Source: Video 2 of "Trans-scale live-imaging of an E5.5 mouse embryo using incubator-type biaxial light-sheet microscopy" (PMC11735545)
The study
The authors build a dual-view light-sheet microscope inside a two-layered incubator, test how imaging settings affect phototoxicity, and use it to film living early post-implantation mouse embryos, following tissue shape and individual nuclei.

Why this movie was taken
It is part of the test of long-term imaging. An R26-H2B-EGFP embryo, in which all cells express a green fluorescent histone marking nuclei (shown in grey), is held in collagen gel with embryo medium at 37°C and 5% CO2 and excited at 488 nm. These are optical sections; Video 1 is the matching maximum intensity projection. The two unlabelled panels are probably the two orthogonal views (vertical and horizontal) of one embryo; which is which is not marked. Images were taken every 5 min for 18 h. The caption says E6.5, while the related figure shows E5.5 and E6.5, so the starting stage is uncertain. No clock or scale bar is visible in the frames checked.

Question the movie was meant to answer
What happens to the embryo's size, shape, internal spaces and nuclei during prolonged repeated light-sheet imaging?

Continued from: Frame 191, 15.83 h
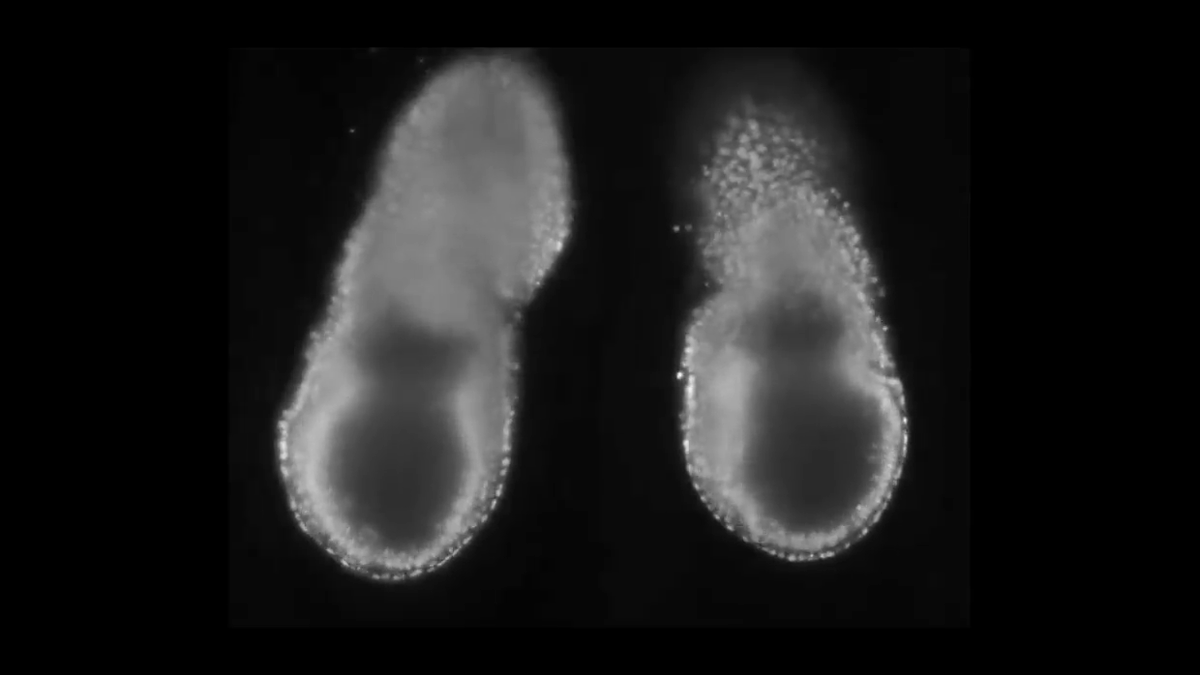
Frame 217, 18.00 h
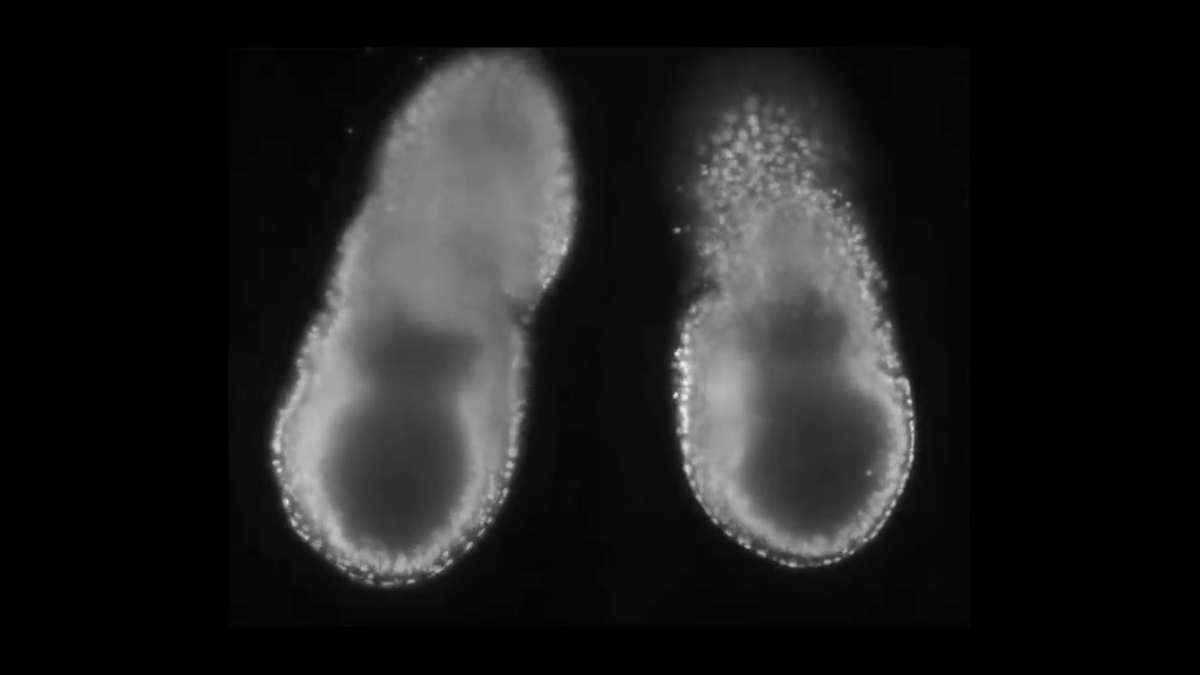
The embryo ends the 18 h still growing, with no late stall. The cup gains another 5-6% in width in both views, about the pace of the preceding two hours, the distal tip advances slightly, and the epiblast lumen widens modestly. Proliferation and fluid accumulation probably both continue. In the orthogonal view one wall also thickens, so tissue contributes there too. The thick, probably posterior flank keeps its dense luminal band over looser nuclei, tapering distally. It therefore still fits a streak with mesoderm, but without tracked ingression. The probable anterior notch persists without clearly deepening, and the extraembryonic cavity changes little.

The small luminal clusters stay visible to about 17 h and then fade. Reincorporation, loss of extruded cells or drift out of plane could explain this, but no lasting mass forms. In the last 20 minutes a single compact nucleus appears just inside the lumen beside the thin flank and could be mitotic or shed. Visceral endoderm over the thick flank remains a crowded file of bright nuclei, as it has since about 9 h, so this is a stable regional difference rather than late stress. Elsewhere the file stays largely continuous, so sustained growth and open cavities argue against severe light damage, though subtle harm remains untested without an unimaged control.

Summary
The egg cylinder is a layered epithelial cup. Pseudostratified epiblast encloses a fluid-filled cavity, visceral endoderm sheathes it, and extraembryonic tissue and the ectoplacental cone lie proximally. H2B-EGFP shows chromatin, leaving cavities dark.

From 0 to about 5 h the embryo kept this order, and the bright, probably torn cells beside the cone mostly disappeared. A one-sided mass in the epiblast lumen cleared between about 5.3 and 6.1 h and was probably grazed wall. From about 5 h to 18 h the cup widened in both views, by about 12% per 2.25 h at first and 4-6% late, finishing roughly 1.7 to 1.9 times its starting width. Its junction-to-tip length grew only by about a quarter. The epiblast and extraembryonic cavities also enlarged and the wall was not stretched thin overall, so proliferation and fluid accumulation probably both contributed. The ectoplacental cone widened too.

By 9.08 h one flank stayed thick opposite a thin one, beneath a crowded file of bright endoderm nuclei. From 11.33 h it showed a dense luminal band over looser nuclei, as expected of a posterior primitive streak with mesoderm. A notch deepened at the opposite junction until about 16 h. No ingressing cell could be followed.

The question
The movie answers this partly. Size, shape and spaces are clear: comparing 2.33, 9.08, 13.58 and 18.00 h, the cup widens in both views without stalling, becomes asymmetric, and keeps its cavities open. The matching projection, which sectioning drift cannot affect, shows the same widening. By contrast, the study's high-power E5.5 embryo fills its lumen with bright nuclei within about 2.5 h and widens only slightly in 20 h. It is a younger embryo, so the comparison is indicative.

Nuclei are answered less well. Visceral endoderm nuclei remain a largely continuous file and condensed nuclei never fill the lumen, which argues against severe light damage. One probable epiblast division is seen at about 0.25 h, but compact luminal nuclei are seen less often later, perhaps through scattering, so continued division is inferred from growth. Deaths and migrations cannot be followed, and the sections drift, especially before about 6 h. Without an unimaged control, slower growth or subtle harm cannot be excluded. The uncertain starting stage also prevents comparison with normal developmental timing.

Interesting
1. One epiblast flank becomes persistently thick, with looser nuclei beneath its luminal band (9.08 to 18.00 h). This could be a streak producing mesoderm. Confidence is moderate, because oblique sectioning and scattering could mimic it. A Brachyury reporter, laminin staining and three-dimensional nuclear tracking would test it.

2. The embryo widens far more than it lengthens: in the projection the cup gains about 75-90% in width while the whole conceptus lengthens by only about 6-10%. Growth may be directed by lumen pressure, or cultured embryos may round up without the uterus, whose physical contact matters for morphogenesis at implantation [PMC10476174]. The widening is fairly certain, its cause a guess. Varying gel stiffness or confinement, draining the lumen and comparing with embryos from the uterus would separate these causes.

3. Endoderm nuclei brighten over the thick flank from about 5.5 h and stay crowded and bright there from about 9 to 18 h, but remain flatter and more spaced distally. This could reflect regional cell shape, local division, stress or the arrival of definitive endoderm. The difference is clear and lasting, but confidence in any cause is low. Membrane labelling, mitotic and apoptotic markers, and endoderm lineage tracing would help, alongside unimaged controls.

